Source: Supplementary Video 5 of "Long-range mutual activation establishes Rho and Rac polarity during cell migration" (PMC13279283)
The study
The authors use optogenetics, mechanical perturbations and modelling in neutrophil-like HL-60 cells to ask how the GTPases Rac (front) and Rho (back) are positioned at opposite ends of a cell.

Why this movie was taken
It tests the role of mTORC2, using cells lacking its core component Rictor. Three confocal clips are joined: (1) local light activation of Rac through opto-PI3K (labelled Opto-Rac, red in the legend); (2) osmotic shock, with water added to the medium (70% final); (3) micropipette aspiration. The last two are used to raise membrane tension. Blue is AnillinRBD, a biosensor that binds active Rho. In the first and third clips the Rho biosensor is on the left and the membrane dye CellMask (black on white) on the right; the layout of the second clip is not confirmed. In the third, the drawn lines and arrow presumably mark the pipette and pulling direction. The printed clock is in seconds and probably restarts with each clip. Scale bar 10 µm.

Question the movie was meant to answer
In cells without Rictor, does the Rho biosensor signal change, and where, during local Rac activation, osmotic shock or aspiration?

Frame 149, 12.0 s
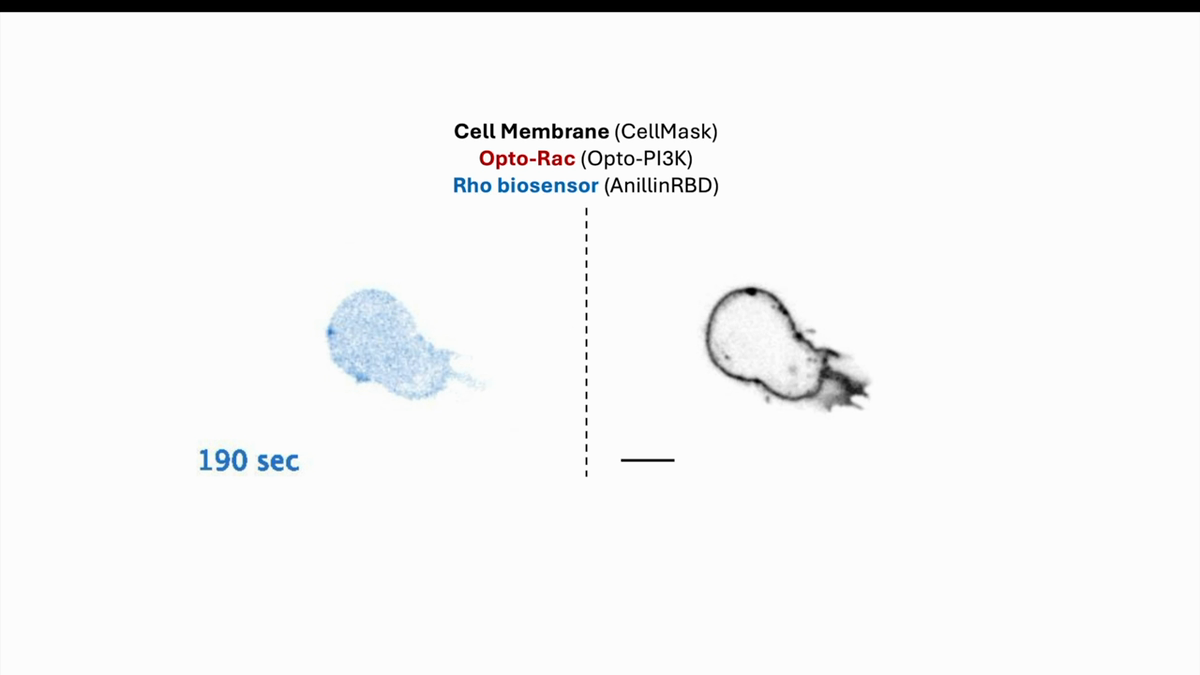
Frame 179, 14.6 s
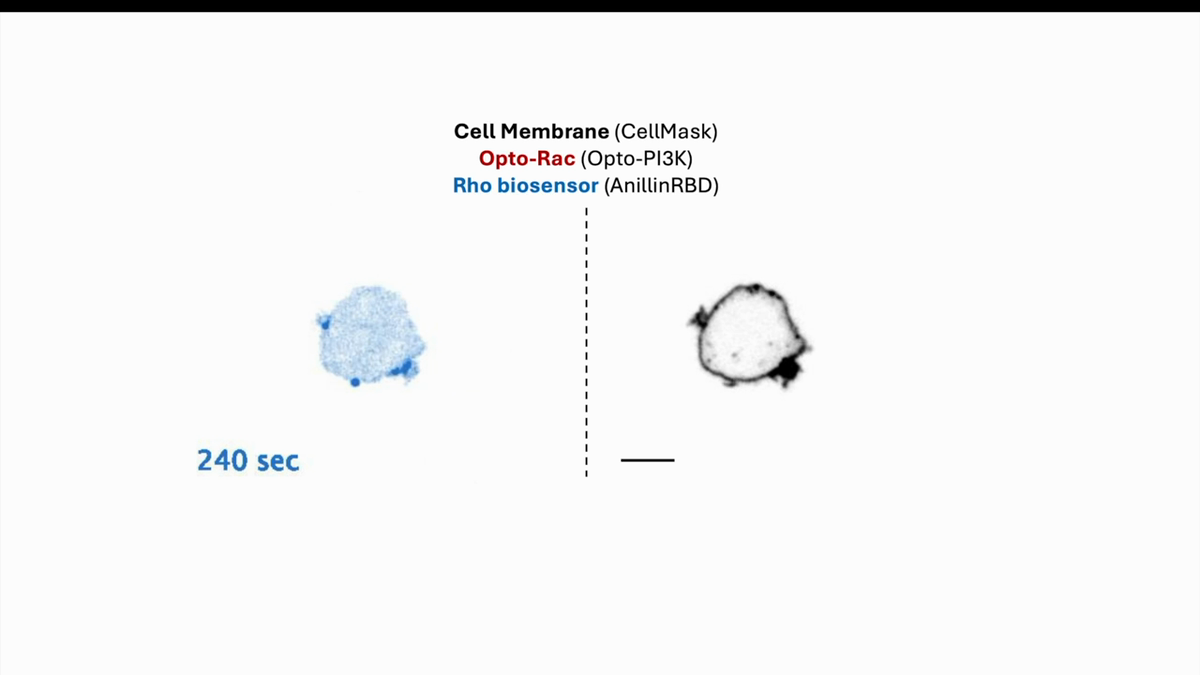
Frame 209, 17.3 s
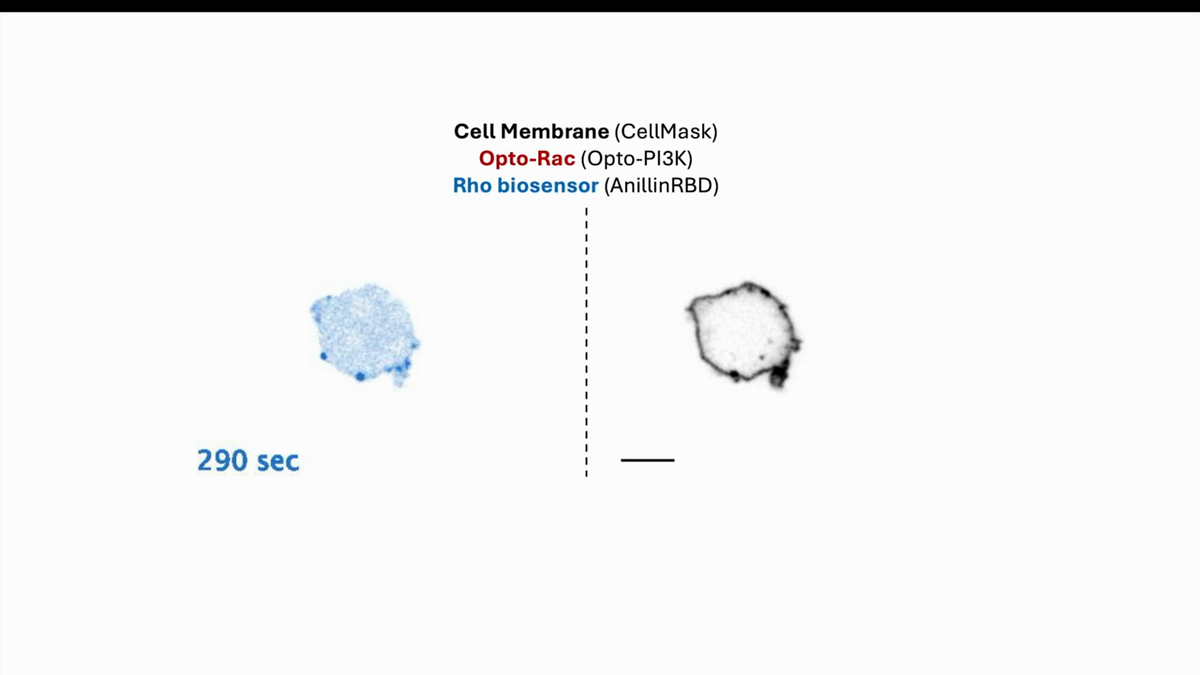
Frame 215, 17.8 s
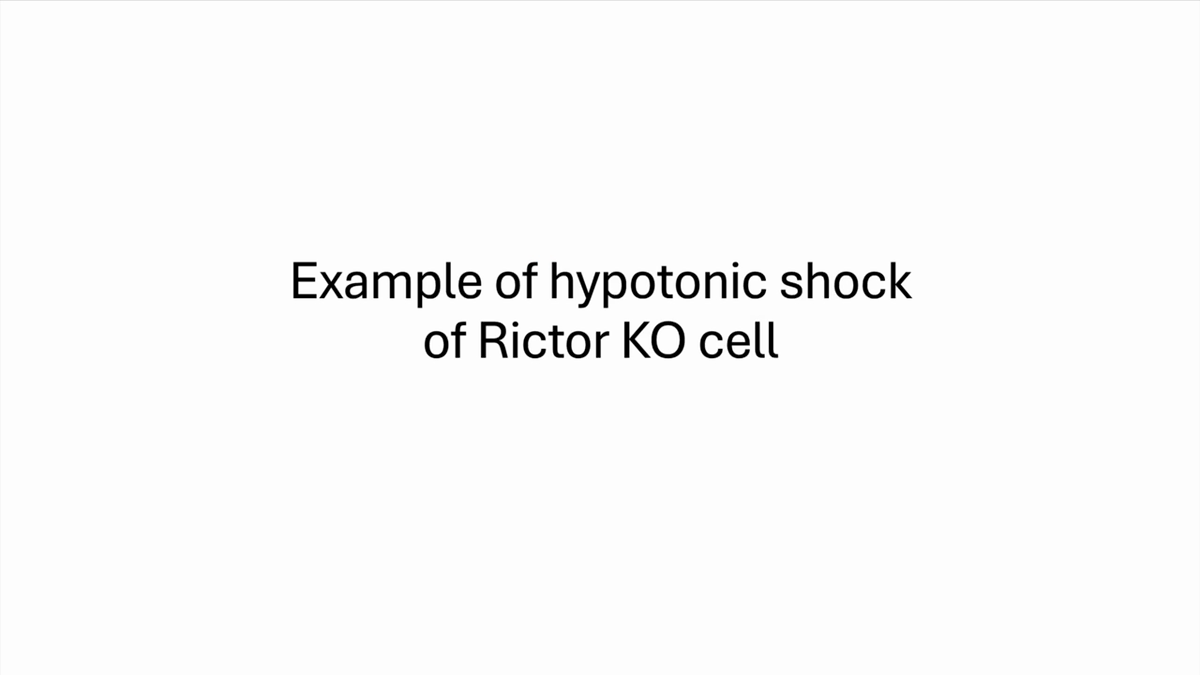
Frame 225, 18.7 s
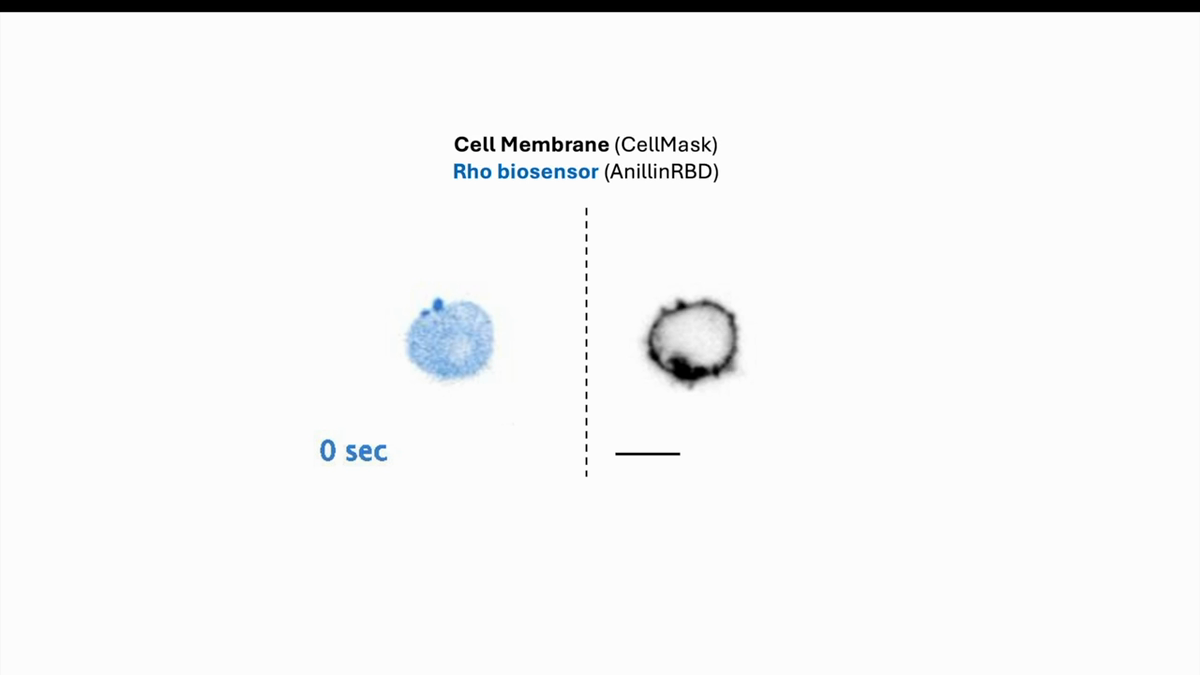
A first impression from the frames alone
AnillinRBD builds up at the old front after the light ends, falls, then partly returns while the membrane there thins. Seen: the only large sensor build-up in clip 1 is at the former front, not the rear. It rises with the dense CellMask knob as the front collapses, falls by 260 s, then partly brightens at 270-290 s while CellMask there keeps thinning. Known: Rac and Rho antagonise each other locally. Inference: Rho may rebound when Rac inhibition lifts, by a local route that does not need mTORC2. That would separate local Rac-Rho antagonism from the long-range link. Stacked membrane could explain the first rise, but it explains the later partial return poorly.

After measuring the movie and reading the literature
Rho signal returns where the front collapsed
In one cell lacking Rictor, the reporter of active Rho is low in the light-driven front and gathers in the membrane knob left as that front collapses; 5 of 8 control cells also show a local return, but piled-up membrane explains part of it and no test yet proves that the signal is active Rho.

Two limits come first. The mutant evidence is one cell, and nothing here proves that the sensor signal is active Rho: no binding-dead sensor, Rho inhibition or Rac image exists for it.

The observation itself holds. In the Rictor-deficient cell of clip 1, the front extends until about 190-200 s with much membrane dye and almost no Rho sensor. As it collapses, summed sensor excess climbs from 53 (200 s) to 19760 (230 s), falls to 2179-2550 (250-260 s), returns to 8157 (270 s) and fades to 3561 (290 s), while membrane dye mostly keeps dropping.

Crumpled membrane must inflate the first peak, because the dye is saturated in over a third of bright knob pixels at 220-230 s. I therefore compared pixels of equal, unsaturated dye brightness. The front holds 0.44-0.54 of the cytoplasmic sensor level while protruding, 0.81-0.99 after collapse and 1.36 at 270 s: a 2.5-fold rise, against at most about 1.4-fold in the cell's other sectors. Stacking alone fits this poorly. But the cell's other tufts read 1.01-1.65 in that period, and one flared and faded before light. The front regains ordinary tuft level, and the three-point second rise may be flicker or focus.

In the control movie, 5 of 8 cells form a local sensor patch at the old front after light-off, rising 1.5- to 5.1-fold. Two cells do not, and one rises around much of its edge. The front shows the largest rise of the four quadrants in all 8. The Rac sensor rebounds at the front in 0 of 8, though it lingers in one and is only a weak control for folding.

The paper plots partial recovery of front Rho in control cells (Fig. 1g), and recovery under blebbistatin and an NHE1 inhibitor. Its averages do not overshoot baseline. In the review file the authors write that blebs show Rac first and Rho later, perhaps to retract them. For Rictor-deficient cells, the figures I opened show only the long-range trace. The nearest outside result is in fibroblasts: RhoA is off in PDGF protrusions and on during retraction (PMC4766498).

My inference: Rho is held down in the Rac front and returns when the front fails, and this one cell does so without Rictor. That is a new case of a known behaviour. Plotting the front quadrant for the authors' 18 Rictor and 25 mSIN1 KO cells, normalised to CellMask and including the tuft, would test it; a binding-dead sensor is needed to call it Rho.

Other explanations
1. Membrane stacking or trapped cytosol alone (about 30%). For: the first peak coincides with the saturated knob; sensor and dye mark the same tufts. Against: 2.5-fold rise at matched CellMask; the broad sheet had more dye with almost no sensor excess; at 270 s sensor rises as dye falls. CellMask in 2D cannot fully exclude folding.
2. Ordinary flicker or focus change: about 50% for the second rise alone, about 10% for the whole event. For: tufts changed as much before light; three time points. Against: all three stay above the 250-260 s level.
3. Off-target or late light response (under 5%). The protrusion peaks 30-40 s after the circle goes, but control protrusions and Rac also outlast light.
4. Display scaling or bleaching (under 5%): cytoplasm flat.

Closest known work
Nearest opened outside paper: PMC4766498. In fibroblasts PDGF protrusion rapidly inhibits RhoA; RhoA reappears at the edge during stalling and stays on through retraction. Same: off in the protrusion, on at the retracting edge. Differs: cell type, FRET sensor, stimulus, no mTORC2 test.
PMC13279283 (source, opened): control front dip and partial recovery; Rac-then-Rho in blebs in the review file. KO front not shown.
PMC8942371 (opened): RhoA-GTP rises before retraction in HT1080 and is high at ruffles; no mTORC2 test.
PMC4029798 (opened by keyword): photoactivated-Rac lamellipodia recede when light stops; no Rho measurement in the passages returned.
PMC10553818 (opened): opto-PI3K in HL-60; keyword search returned only references, so I make no claim about Rho there.
Left as new: the low-then-return pattern in a Rictor-deficient cell (n=1).

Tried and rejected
Mask registration between panels was poor (overlap 0.34-0.61; crop cut the cell top); replaced by a fixed offset checked on sensor puncta (1-3 px). Front values during light (50-150 s) are contaminated by the drawn circle and unused. A check cropped upper-row cells and missed cell 2; checks corrected this. The fold test alone gave 6 of 8; cell 1 was dropped as not local. The sensor/CellMask ratio at 220-240 s was rejected for saturation. Three literature searches found no closer case.

